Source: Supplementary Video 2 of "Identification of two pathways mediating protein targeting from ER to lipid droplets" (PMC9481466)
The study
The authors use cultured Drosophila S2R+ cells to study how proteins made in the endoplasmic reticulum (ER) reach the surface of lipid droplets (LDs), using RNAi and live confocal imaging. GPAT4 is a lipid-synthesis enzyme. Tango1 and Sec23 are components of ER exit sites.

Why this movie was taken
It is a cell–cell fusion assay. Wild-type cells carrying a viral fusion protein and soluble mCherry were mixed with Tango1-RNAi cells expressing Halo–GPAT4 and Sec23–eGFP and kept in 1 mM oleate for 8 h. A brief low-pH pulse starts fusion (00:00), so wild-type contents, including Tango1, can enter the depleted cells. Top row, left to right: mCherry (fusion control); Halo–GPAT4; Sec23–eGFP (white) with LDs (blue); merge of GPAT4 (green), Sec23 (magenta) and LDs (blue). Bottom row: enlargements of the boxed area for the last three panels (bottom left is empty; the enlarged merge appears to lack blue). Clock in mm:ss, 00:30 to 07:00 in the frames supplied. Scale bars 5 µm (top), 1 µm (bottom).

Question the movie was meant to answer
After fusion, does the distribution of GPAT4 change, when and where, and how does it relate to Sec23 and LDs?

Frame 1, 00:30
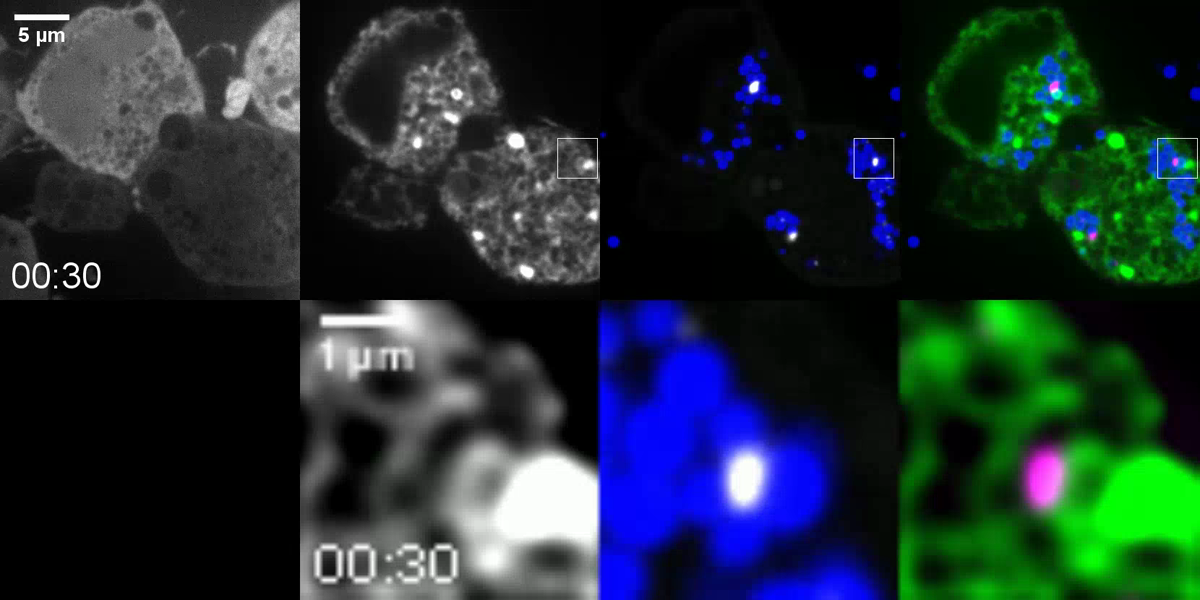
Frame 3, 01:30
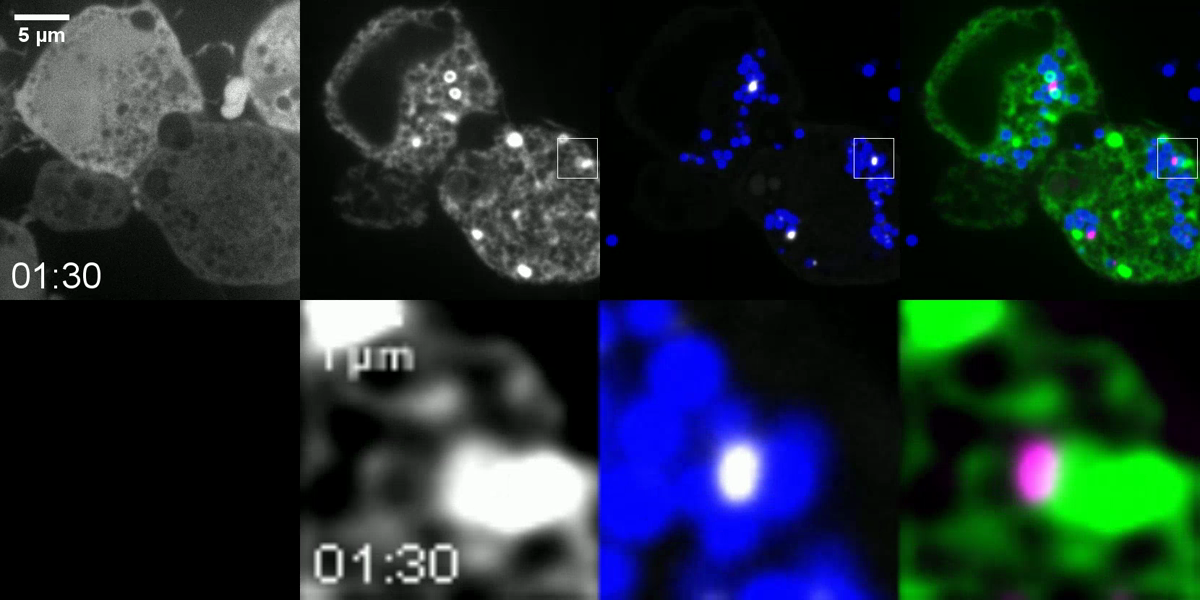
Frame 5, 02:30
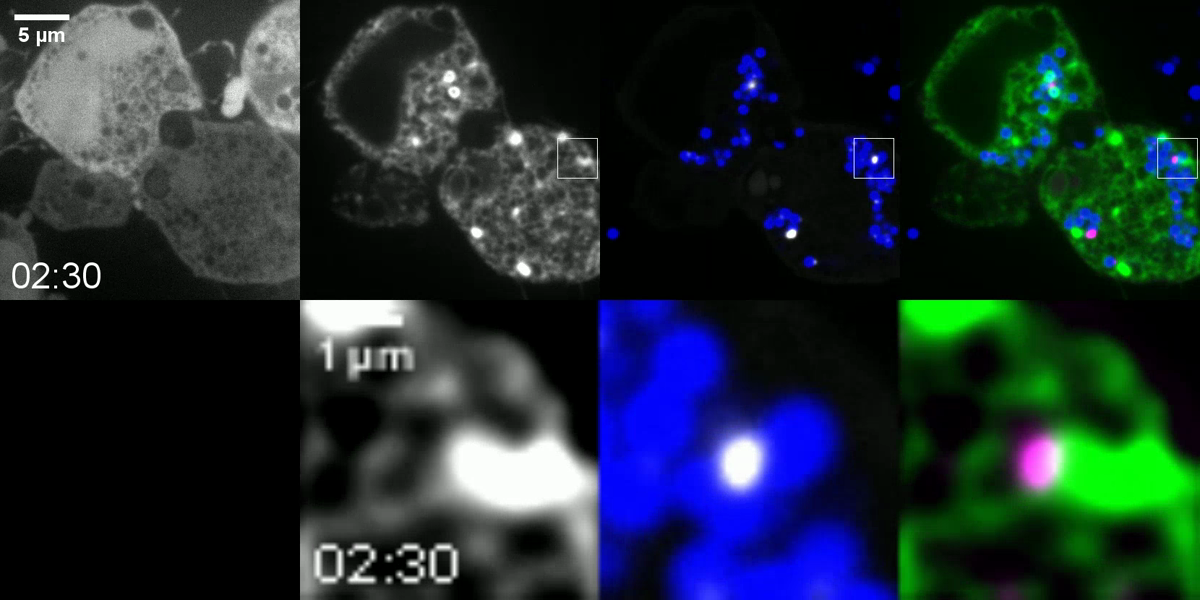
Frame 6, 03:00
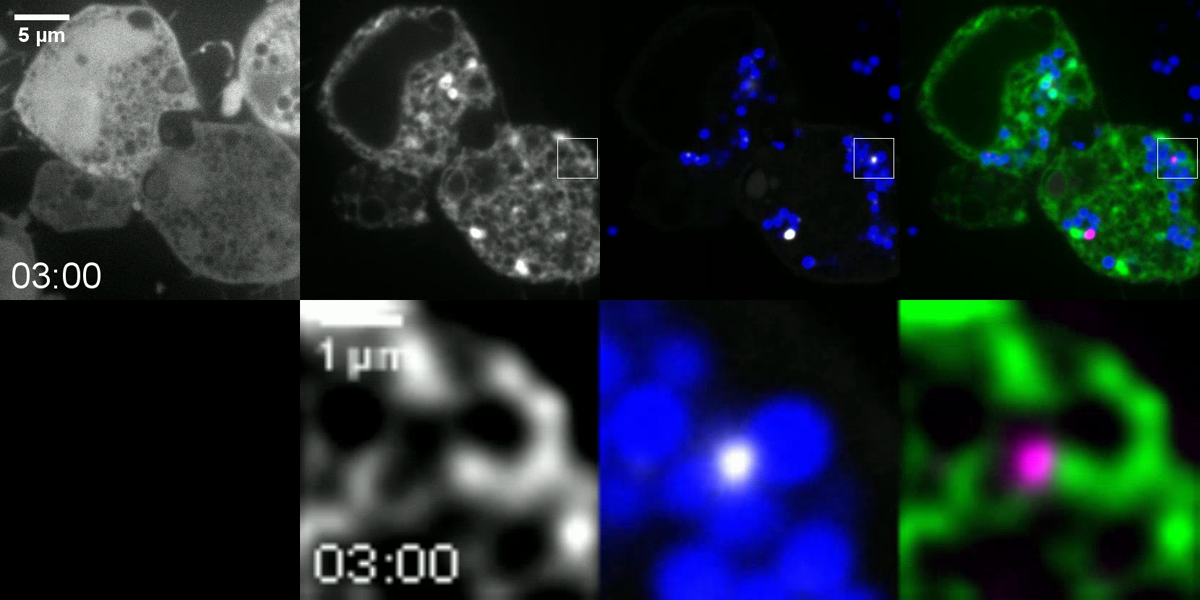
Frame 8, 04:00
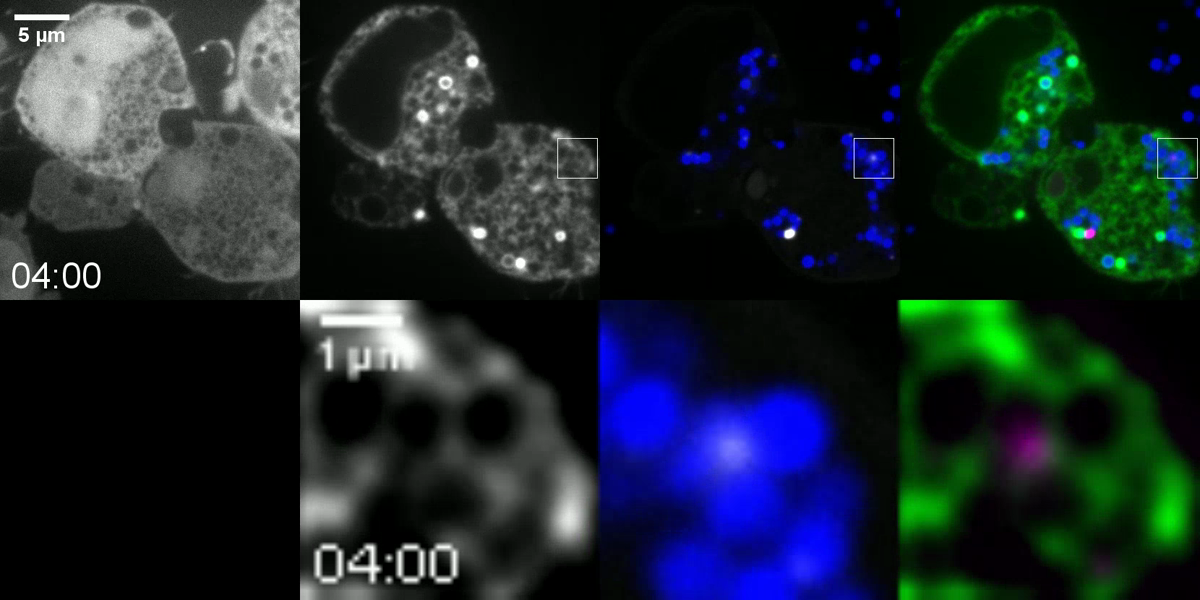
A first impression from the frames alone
One exit site appears to serve LDs one after another while a third touching LD stays bare. Seen: an LD touching this Sec23 punctum is GPAT4-coated by frame 4. An LD at the same contact is bare in frames 6-10, ringed in frame 11 and strongly coated in frames 12-14. The LD on the other side stays bare throughout. Inference: if the first two are different droplets, Sec23 contact is not sufficient and the exit site may form or use one productive ER-LD connection at a time. The limiting step would be making or opening a bridge, not the supply of GPAT4 or the presence of the coat. Focus shifts limit certainty.

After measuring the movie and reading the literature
Two droplets at one exit site coat unequally
Beside one ER exit-site spot (1 of 3 bright spots in this movie), one fat droplet carried the enzyme GPAT4 early, a second droplet in another focal plane gained it minutes later and at least two neighbours stayed bare, but one 2D movie cannot show that the exit site feeds droplets one at a time.

The decisive test, following every droplet around one exit site in 3D, cannot be made here: the movie is one plane and its focus moves. What follows is one site: 1 of 3 bright Sec23 puncta in this movie, and not repeated at the boxed punctum of Supplementary Video 3 (0 of 1).

After fusion, GPAT4 moves from the ER onto some lipid droplets. The first reader was unsure whether the early and the late coated droplets are the same. They are not. Measured from the Sec23 punctum, the right-hand droplet is in one of two places: A in frames 1, 3 and 4, B in frames 2 and 5-14, with both in frame 3. Distant droplets follow the same focus changes, though the planes grade into one another.

A is truly coated: the less-saturated merge shows a closed ring in frame 4. But it was above ER level at 00:30 and lies against a bright GPAT4 body without LD stain, so neither onset nor source is known. It then leaves focus. B was bare in frames 6-10 and loaded over frames 11-14 (rim 67 to 201), also when planes are matched. Two neighbours laterally nearer to Sec23 than B stayed at ER level in frames 6-14; whether they touch it in depth is untested.

So unequal coating, with A coated before B, is seen in projection. One-at-a-time use is not: we never see A stop before B starts. In Supplementary Video 3 one large droplet loads while two neighbours stay dim, with no second loading. In the fused upper cell several droplets are ringed together by the end (by eye).

Independent timing suffices. The paper plots about 37% rescue among Sec23-positive droplets, so insufficiency of Sec23 contact is already published; the nearest earlier work, a COPI fusion assay, found lags of 1-25 min before rapid loading. With such odds two coated of four is ordinary. That GPAT4 supply is not limiting is inference, untested here.

What I did not find in the paper is the other droplet: its enlarged strip begins at 2.5 min, just after A is most clearly ringed, and no passage or figure I read scores several droplets per punctum. What remains new is one instance of known asynchrony around a single exit site. A volume time series with unsaturated GPAT4, testing whether loading of one neighbour suppresses another, would decide it.

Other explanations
R1. One productive bridge per exit site at a time (first reader's inference; about 8%). For: A coated while B bare, then B loads with C and D bare. Against: nothing shows A stopped loading before B began; n = 1 site; Supplementary Video 3 gives 0 of 1.
R2. A's coat predates fusion or comes from the bright GPAT4 body on its far side, not this punctum (about 22%). For: A is above ER at 00:30 and brightest towards that body; GPAT4-bright bodies exist at t=0 in Fig. 5d. Against: the Sec23-facing rim also rises, 119 to 165 in plane-matched frames; the paper states GPAT4 did not target LDs before fusion.
R3. A and B are one droplet that moves, losing and regaining its coat (about 3%). Against: both visible in frame 3; position alternates with the focus of distant LDs.
R4. B's ring is only refocusing (about 2%). Against: B is sharp and bare in frames 6-7, bright in matching frame 12.

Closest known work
Nearest: PMC3913038 (Wilfling 2014, opened at passages): same kind of cell-fusion rescue, betaCOP-depleted; GPAT4 reaches some LDs, lag 1-25 min, tau 3.6 min, about 5-9 ER connections per LD from a model. Same: asynchronous onset, subset of LDs. Different: no Sec23 marking. PMC9481466 (source, opened): same movie; lacks per-site analysis. PMC13278972 (2026, opened at passages): human cells, LiveDrop enters LDs through seipin bridges at similar subregions; different cargo. PMC13723486 (Tango1/Sec16/Sec12 at Drosophila exit sites): opening only, not opened. Left as new: one instance of unequal, staggered coating among several LDs beside one Sec23 punctum. Searches for one site serving several LDs returned no match.

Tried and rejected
One moving droplet: rejected (both present in frame 3; focus grouping), though focus grades rather than jumps between states. Refocusing of B: rejected by plane-matched frames. Saturated zoom panel replaced by top-row merge. Apparent offset between panels: top panels register to the merge with zero shift; blue registration of the enlarged merge is meaningless because it lacks LD signal. A's fixed position after frame 5 samples B's rim, so was not used. Automated count of LDs per Sec23 punctum: three bright puncta in Video 2, but the Sec23 overlay is white and is itself detected as an LD, and puncta drop out with focus; used only for the number of puncta. In the same call one LD by the upper-cell punctum read 237 at frame 4 with two others at 123-132; the punctum was lost by frame 6, so order could not be scored.

